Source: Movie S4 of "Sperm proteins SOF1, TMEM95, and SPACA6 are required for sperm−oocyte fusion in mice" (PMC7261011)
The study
The authors use CRISPR-Cas9 to delete, one at a time, three testis-enriched mouse genes (Sof1, Tmem95, Spaca6) predicted to encode membrane proteins, and test what the sperm of these males can do at fertilization.

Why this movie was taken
It is part of the in vitro fertilization (IVF) test of Tmem95 knockout sperm (1,919-bp deletion at the Tmem95 locus). Wild-type oocytes, still in their cumulus cells when sperm were added, were incubated with knockout sperm; the paper scores IVF after 6 h, and this movie was probably taken about then (its exact time is not stated). No control sperm are listed for this movie. It appears to be one transmitted-light view of many oocytes, with no fluorescent marker and no labels. In the paper, an egg with two pronuclei is scored as fertilized. Frame interval, playback speed and scale are not given; whether the focus is moved during filming is not stated.

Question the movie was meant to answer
After IVF with Tmem95 knockout sperm, what state are the oocytes in, and where are the sperm and what are they doing?

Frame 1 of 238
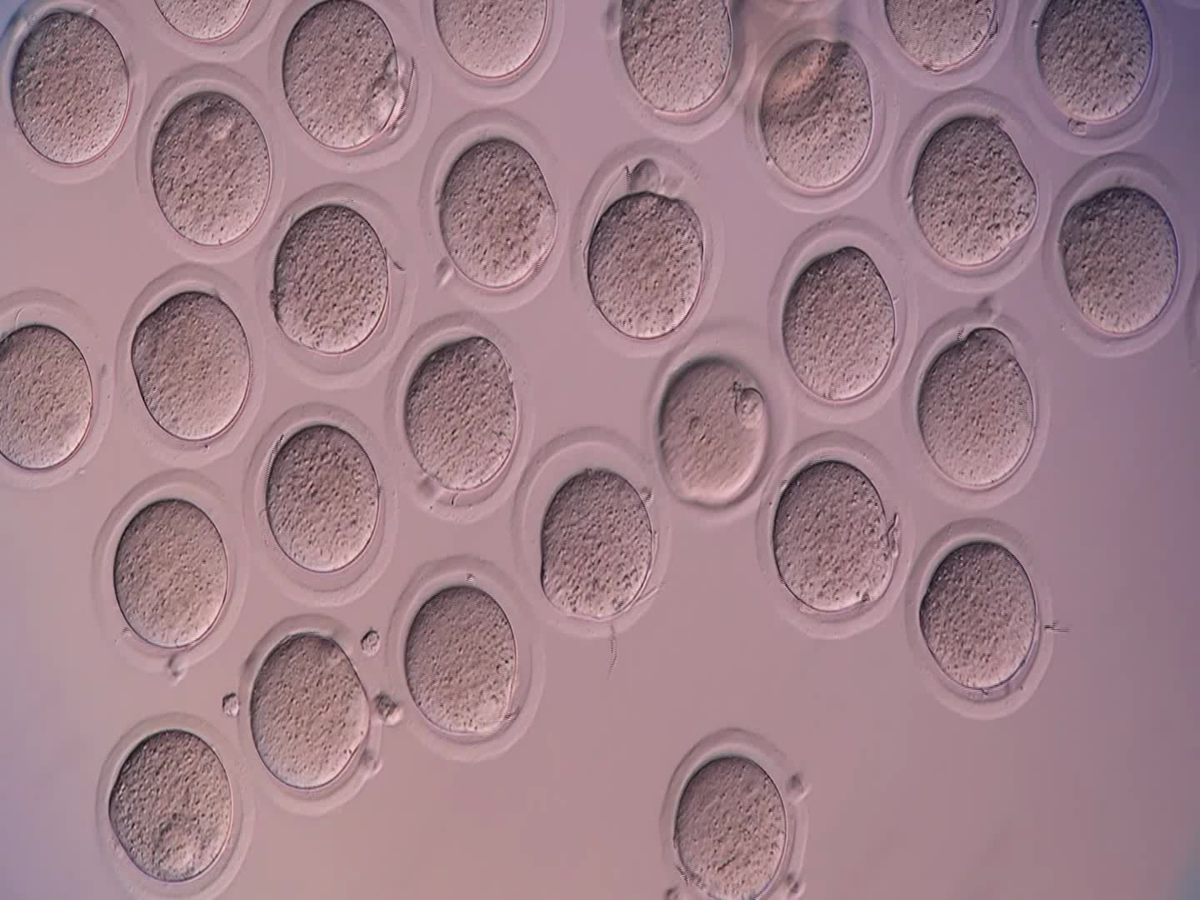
These are ovulated mouse eggs after IVF with Tmem95 knockout sperm, each a single granular cell inside a glycoprotein coat, the zona pellucida, with the fluid-filled perivitelline space between them. Normally, sperm cross the cumulus and zona, then bind and fuse with the egg membrane (known to need sperm IZUMO1 and egg JUNO). Fusion triggers calcium oscillations, completion of meiosis with release of the second polar body, and changes in the zona and membrane that limit further sperm entry; two pronuclei follow within hours. The experiment asks which of these steps fails without the TMEM95 protein.

The eggs are largely free of cumulus, with only a few small round cells, probably cumulus remnants, beside one of them. Most are uncleaved and show no clear pair of pronuclei, although one focal plane could miss them. Smooth bulges on several eggs may be the cortex over the metaphase II spindle, which would fit eggs still arrested in meiosis. Fine, tail-like filaments and small hooked profiles lie at the zona or along the egg edge, so some sperm have reached the eggs and a few may be inside the zona. A still frame cannot show whether they are swimming, nor prove that fusion has failed.

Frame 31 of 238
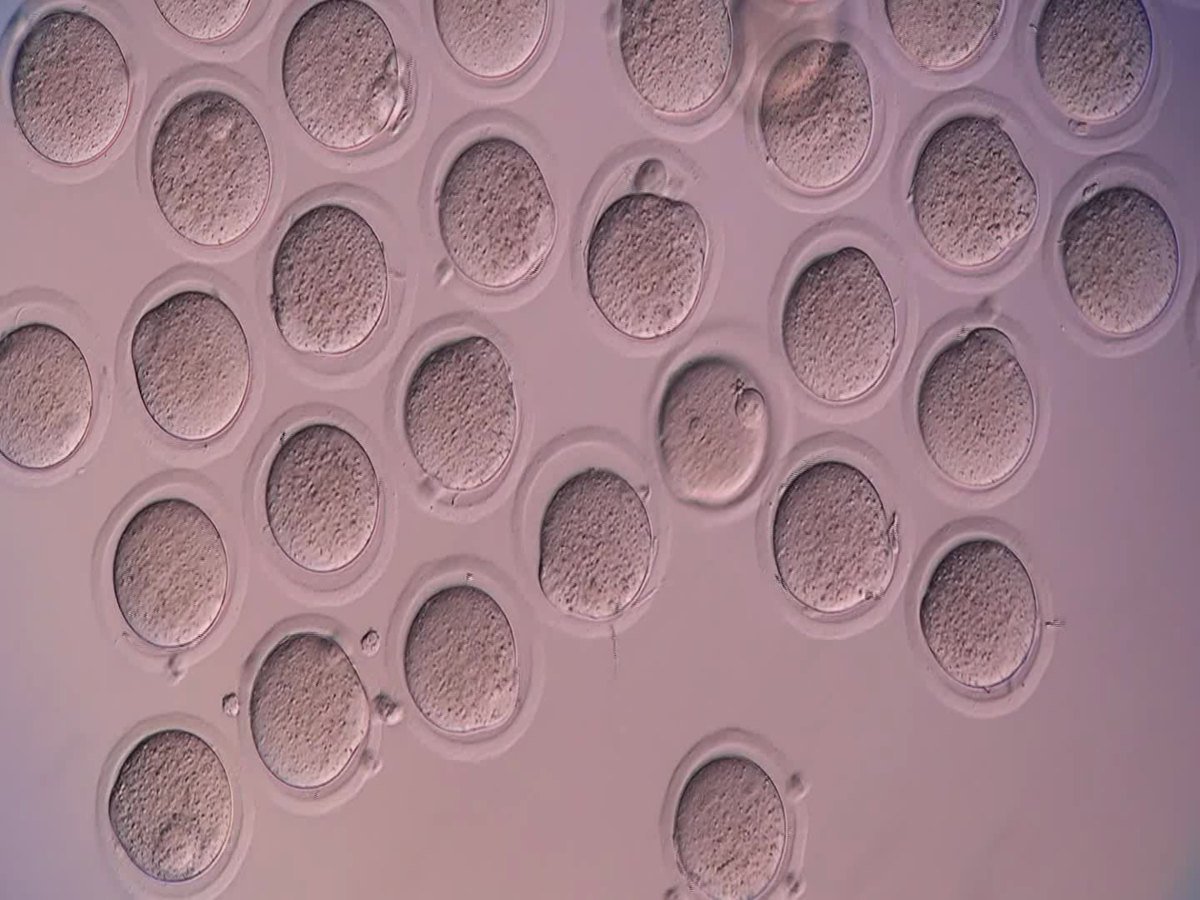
Knockout sperm are alive and beating, and some eggs are already being turned inside their coats. The tail below one central egg goes from bent to nearly straight, and the tail outside the zona of an egg near the edge of the group also changes shape, while both stay anchored. This fits sperm bound to or embedded in the zona, with dynein still bending their axonemes. In an egg at the top of the group, another tail sweeps along the inner side of the zona, so this sperm has probably crossed the coat without TMEM95.

The egg to the lower left of the central one turns about 12 degrees and an egg further up and left about 8 degrees, while their zonae and several neighbours hold still. Focus or stage drift cannot do this to single eggs; sperm pushing from beneath the zona probably can. In other work, beating stops within about a minute of fusion [PMC12894720], so these beating sperm are probably unfused.

No egg cleaves or gains a clear pair of pronuclei, but the interval may be only seconds, too short to judge development.

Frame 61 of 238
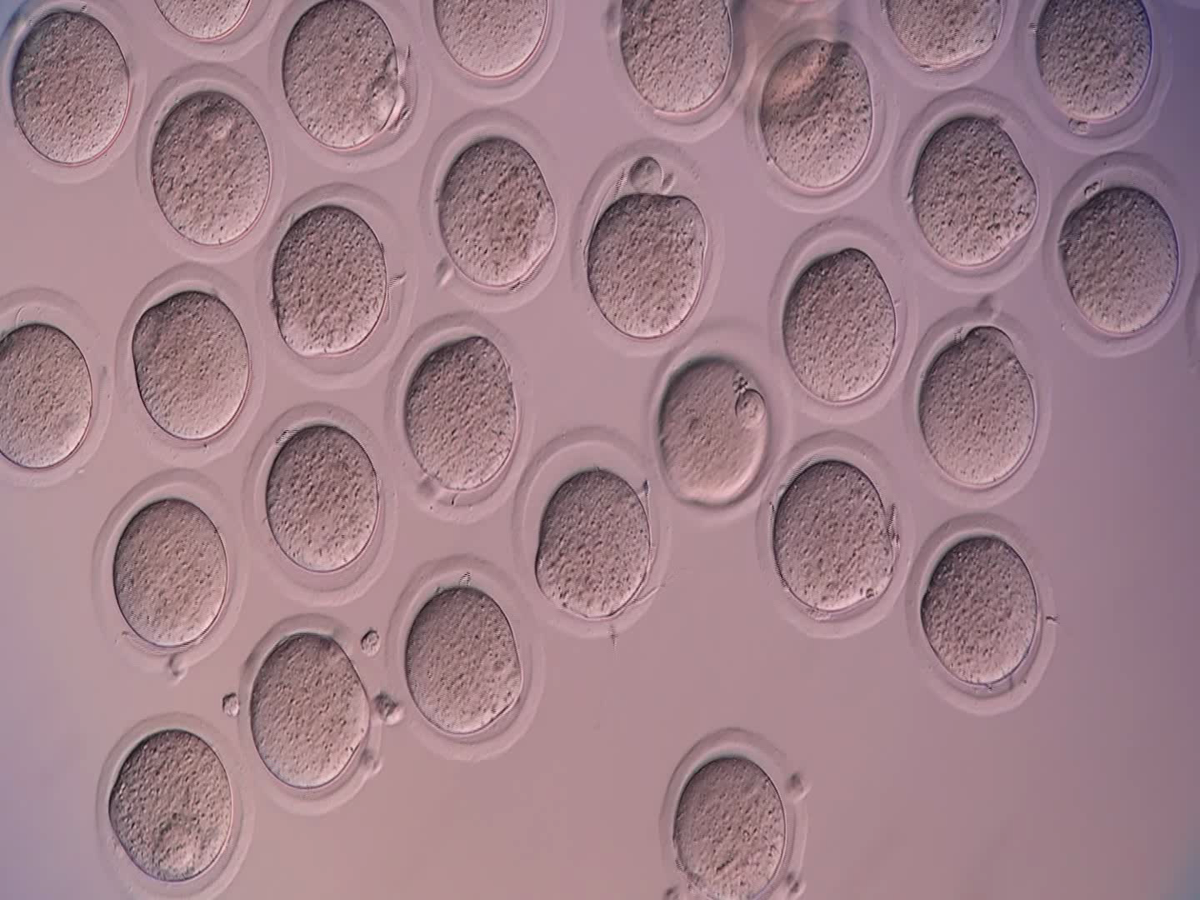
Knockout sperm keep beating, and the eggs respond only mechanically: some are turned, none is activated. The tail anchored below the central egg swings, foreshortens and re-extends several times without leaving its attachment, which shows that a sperm lacking TMEM95 still has ATP and working dynein.

The egg to the lower left turns a further 19 degrees or so and the central egg about 7, each within a zona that stays put. At the lower-left egg, two small profiles now stand between zona and membrane, and one changes shape while its outer end keeps its place at the zona. This strengthens the case for live sperm in the perivitelline space, because a force that turns the cell but not its coat probably acts there.

The rounded body beside another egg becomes more distinct as that egg rolls, while motionless eggs keep their sharpness, so it is probably an existing polar body coming into profile. It is not evidence of a newly released second polar body. No clear pair of pronuclei appears.

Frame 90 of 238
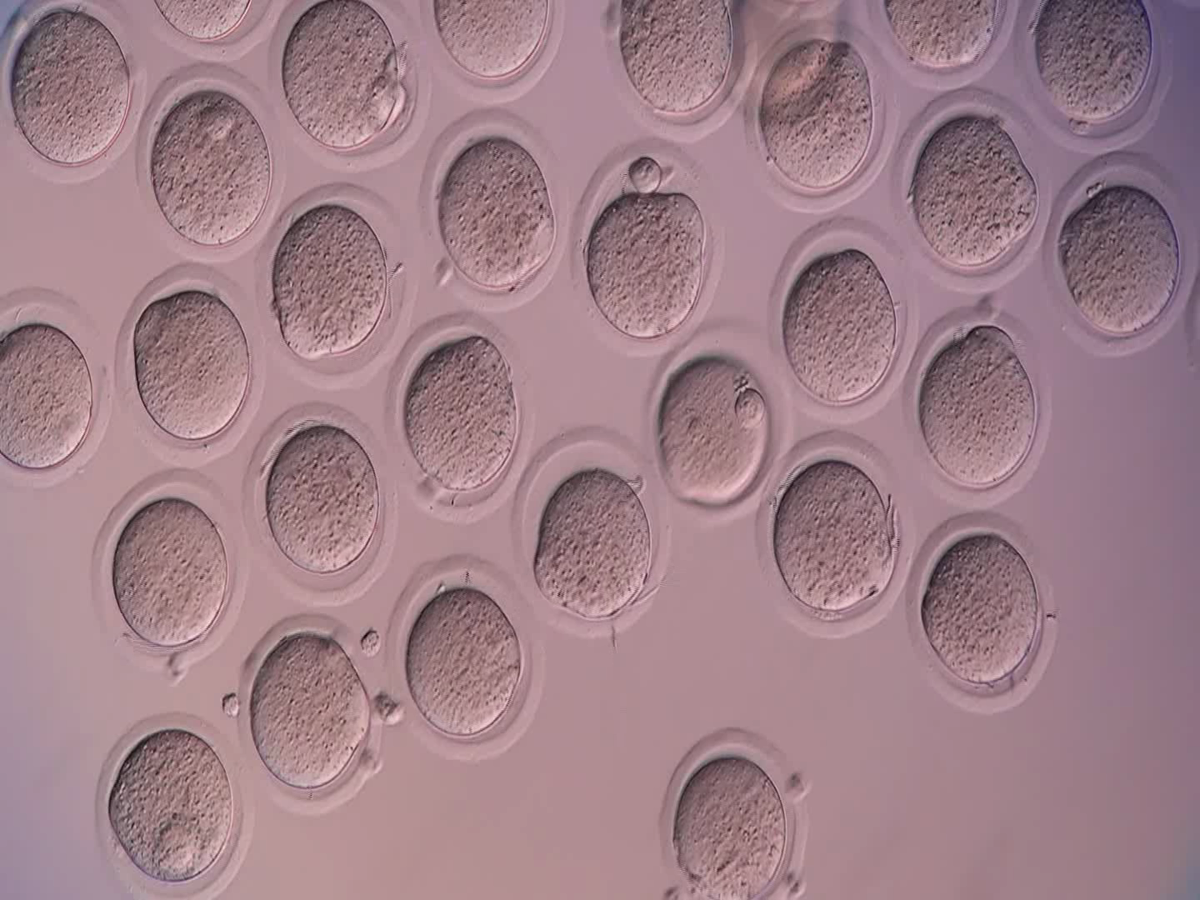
Knockout sperm keep working their tails against the eggs, and more eggs start to turn, in different directions. The egg to the lower left of the central one turns counterclockwise by about 21 degrees, while two eggs that had hardly moved, one up and left of centre and one further left, now turn clockwise by about 12. Opposite directions in neighbours rule out a common drift and point to a separate push at each egg, probably from its own sperm.

At the shoulder of the central egg, a small sperm profile just outside the membrane changes from an upright filament to a hook projecting toward the zona, while its base stays at nearly the same spot. The profiles beside the egg to the right move along with its surface as that egg turns, so some may adhere to it, though their heads cannot be resolved.

In other work, Tmem95-null sperm accumulate in the perivitelline space in close contact with the egg membrane, as Izumo1-null sperm do [PMC7295574]. A similar state is probable here, but motility and turning alone do not prove it. The eggs remain uncleaved, with no clear pronuclear pair.

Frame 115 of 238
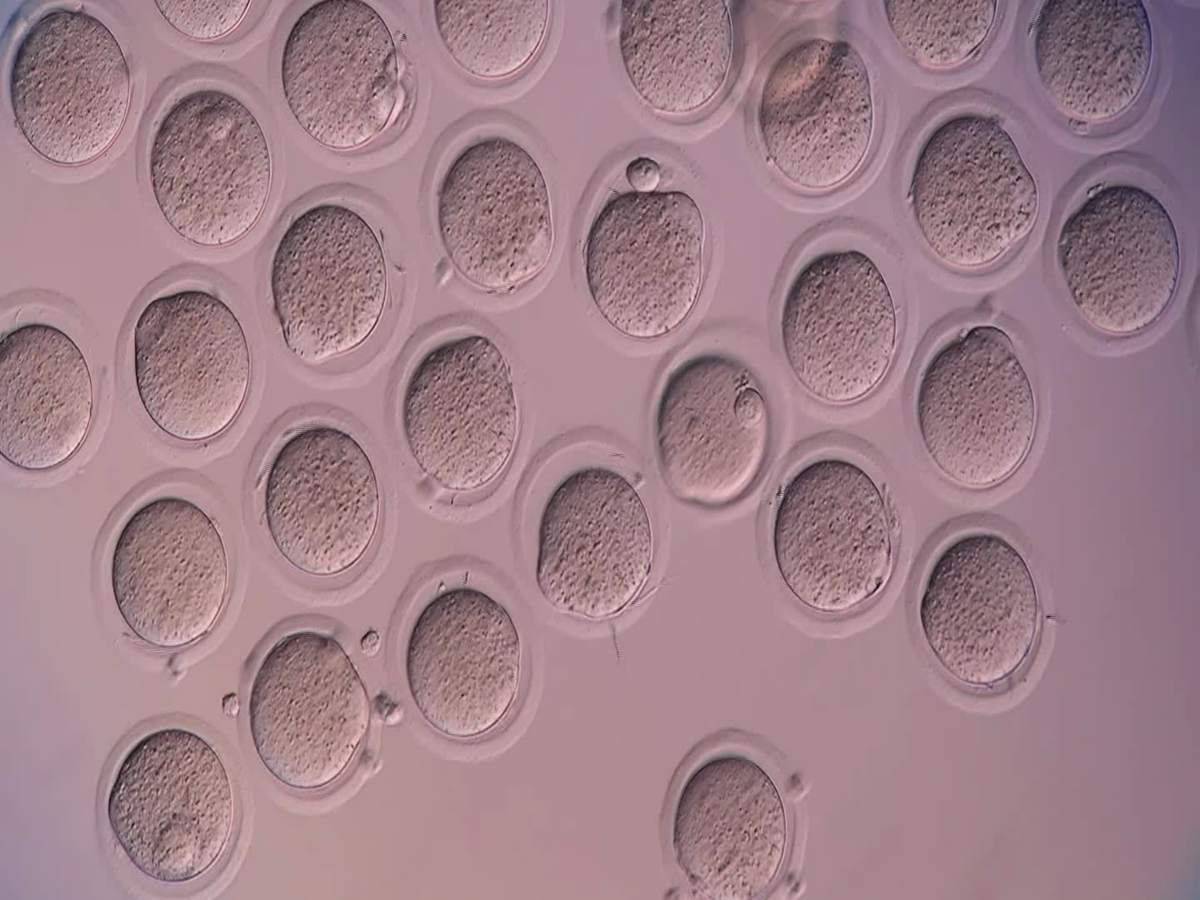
More than one knockout sperm now appears to lie inside the zona of the central egg, which is what an egg that has not fused, and so has raised no block to entry, would allow. Fine filaments become visible in the wide perivitelline space above this egg, while the separate hooked profile at its shoulder shrinks and straightens. The egg itself rocks back by about 8 degrees after its earlier clockwise turn, and the tail below it keeps swinging from its fixed base. Such a reversal suggests that competing or changing pushes act on it. The egg to the lower left turns another 16 degrees and the one to the right about 11.

After normal fusion, the egg releases cortical granules whose protease ovastacin cleaves ZP2, and it sheds JUNO from its membrane; together these are thought to limit further sperm. Continued accumulation would therefore fit a failure at the membrane step, but no sperm is seen entering here.

The smoother egg, probably lying at another height, keeps its rounded inclusion and faint spot, which do not make a clear pronuclear pair, and no egg advances visibly.

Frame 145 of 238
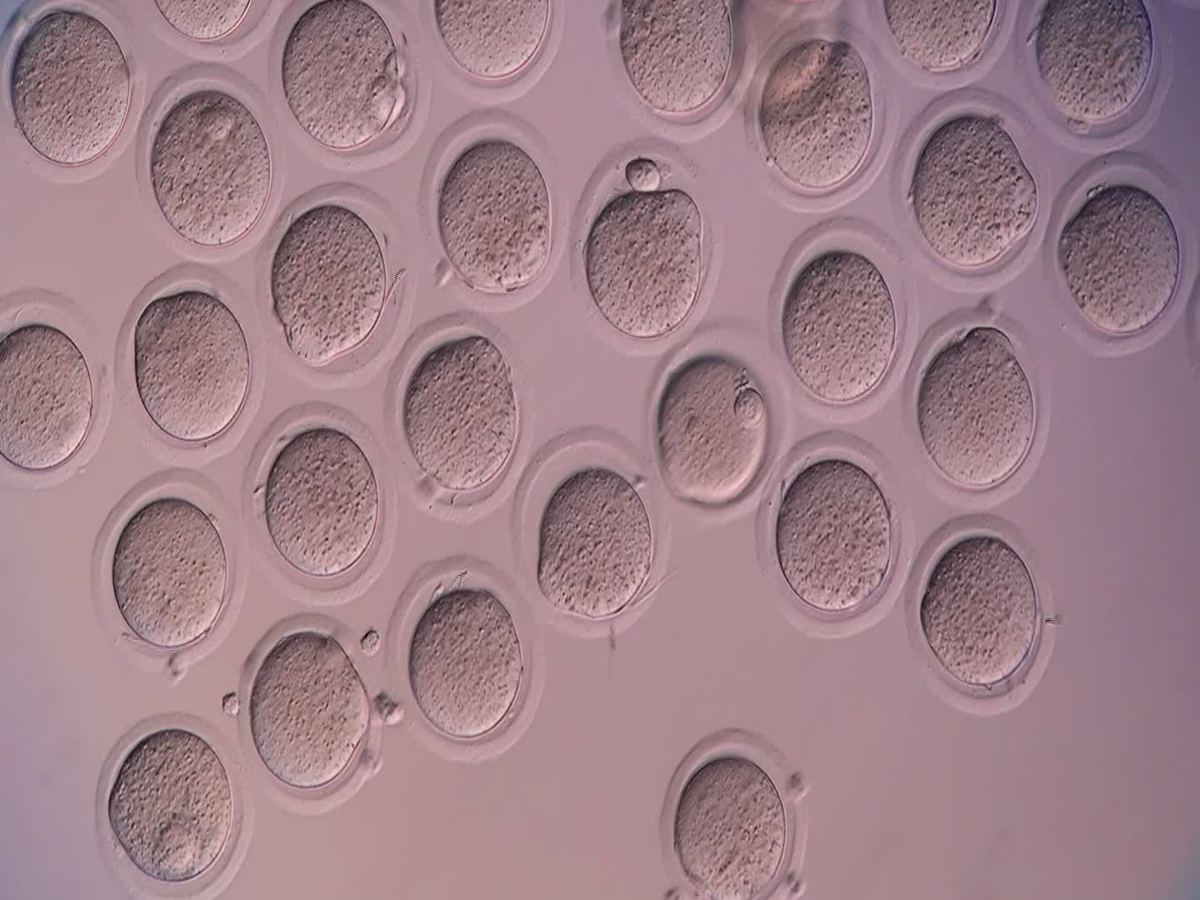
Knockout sperm keep beating at the egg surface, and several eggs go on turning inside zonae that stay put. The egg to the lower left of the central one has by now turned about 86 degrees since the first frame, 18 of them in this interval, and the one to the right about 30. Their zonae and several neighbours do not move, so neither the stage nor the medium is carrying them. In other work, mouse eggs are spun as whole bodies by sperm beating on the zona [PMC5335560]; here the cell turns within its coat, which places the push beneath the zona. Live unfused sperm are the likely source, though attachment is not resolved.

Above the lower-left egg, upright filaments become a curved hook against the membrane. Beside the right-hand egg, profiles along one edge largely disappear as its outline smooths, probably because the turning surface has carried them out of the focal plane.

At an egg further left, a slanted filament stands out beside the membrane, another beating tail. The filaments above the central egg fade, so counts from single frames do not measure accumulation. No egg cleaves or shows a clear pronuclear pair.

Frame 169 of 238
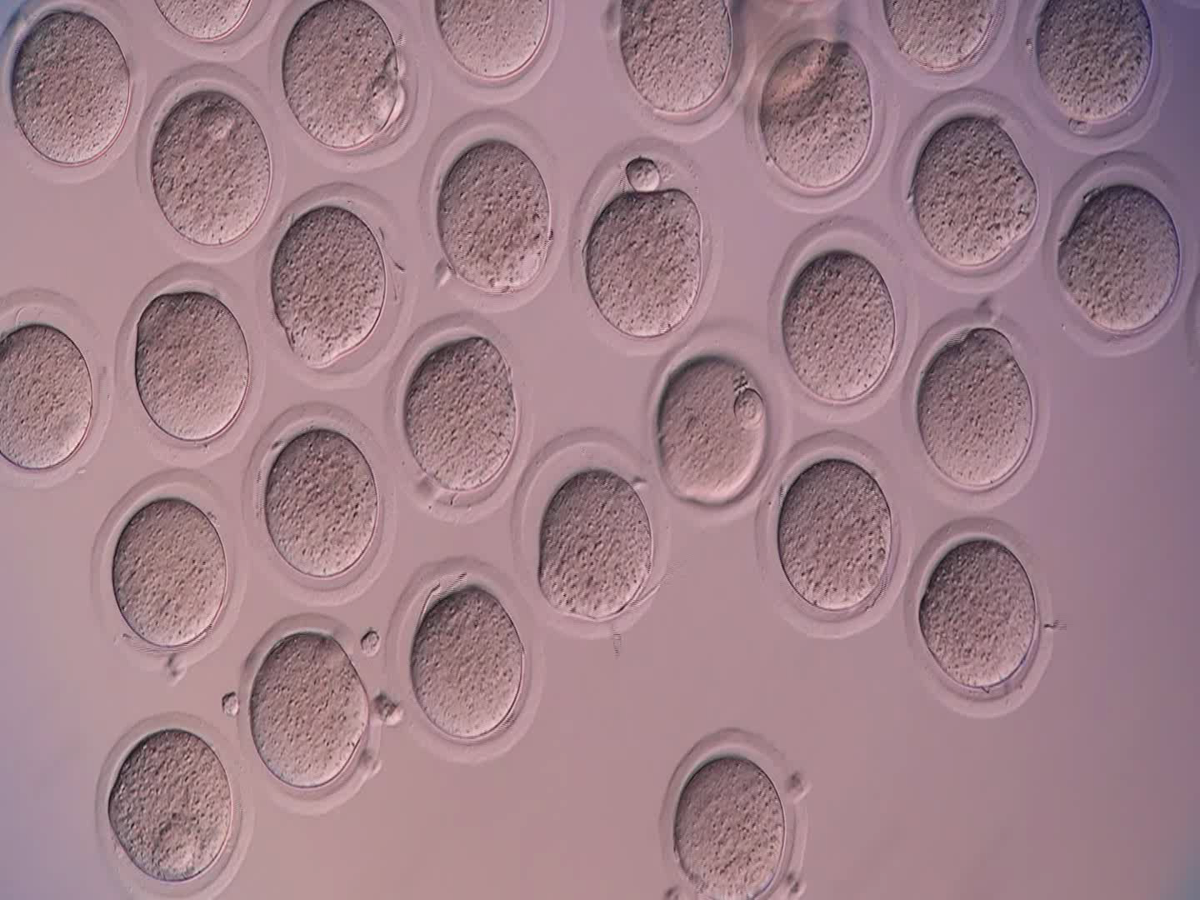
Knockout sperm remain active around eggs that turn but show no sign of fertilization. At the egg to the lower left of the central one, two tails now sweep as long, slanted filaments in the perivitelline space, their outer ends held at two separate places on the inner zona. Those places stay fixed although the egg has turned about 100 degrees beneath them. These sperm are therefore not carried round with the membrane, as they would be if their heads were stuck firmly to one patch of it; a sliding or repeated contact is more likely.

The egg to the right turns about 18 degrees, its fastest spell so far, and a new filament lies along its lower edge. An egg at the far edge of the group, nearly still until now, turns about 14 degrees. The profiles lost earlier beside the right-hand egg have not returned to the same place, which fits their having moved away with its surface rather than having been taken up.

The tail below the central egg now looks shorter because it folds back on itself near the zona. No egg cleaves or gains a clear pronuclear pair.

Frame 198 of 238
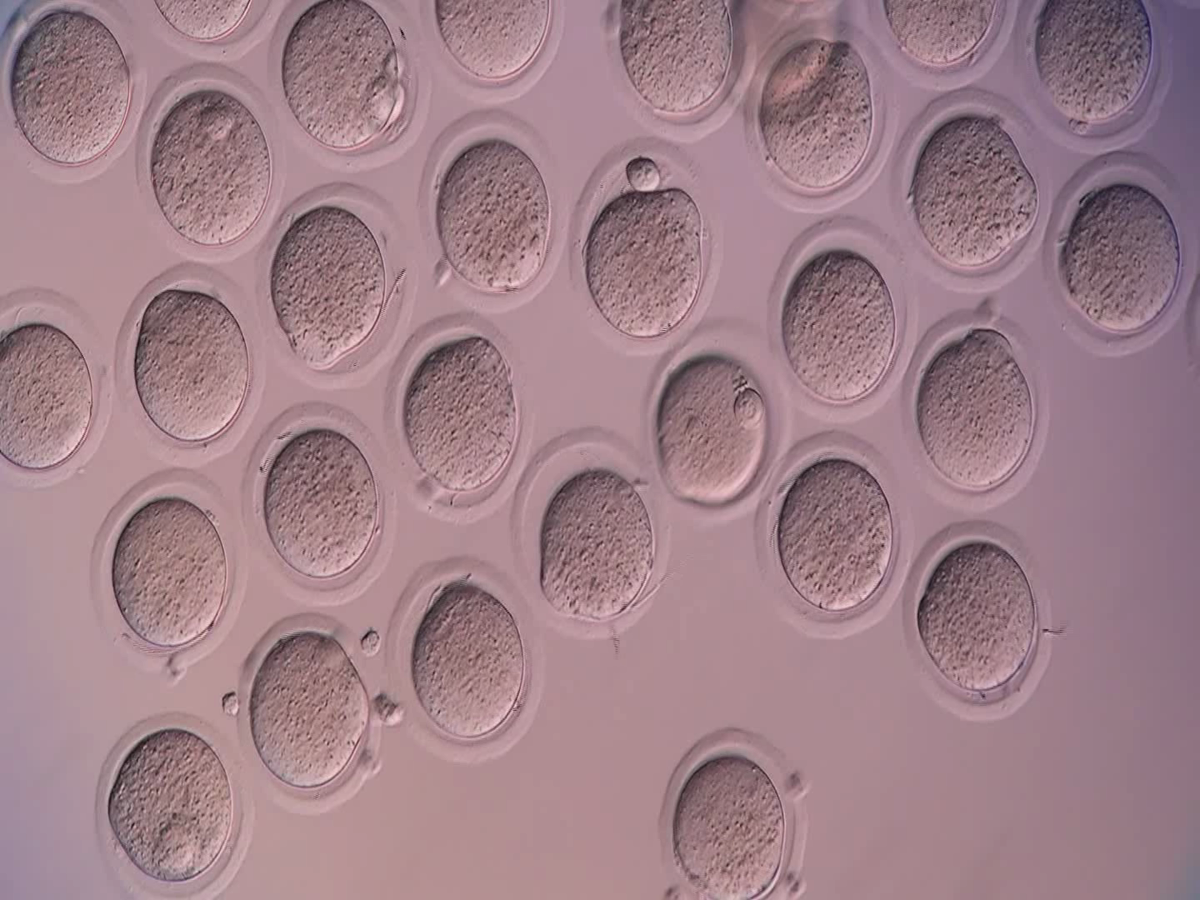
Knockout sperm keep beating at the same attachment sites, and none is seen being taken up by an egg. The tail below the central egg stays mostly folded close to the zona, opening partly and closing again, so it is still motile and has been neither released nor incorporated. The tail outside the zona near the edge of the group also keeps bending; that egg rolls slightly together with its zona, as expected when a sperm is fixed to the coat itself.

The egg to the lower left of the central one turns about another 21 degrees, and the two filaments above it shorten and change angle while keeping their places at the zona. Beside an egg further up and left, a longer slanted filament comes into view, another beating tail. Such motility argues against recent fusion of these particular sperm, but does not show whether their heads bind the membrane.

The turning egg on the right slows to about 4 degrees. The eggs remain uncleaved without a clear pronuclear pair, though this interval is probably too short to test development.

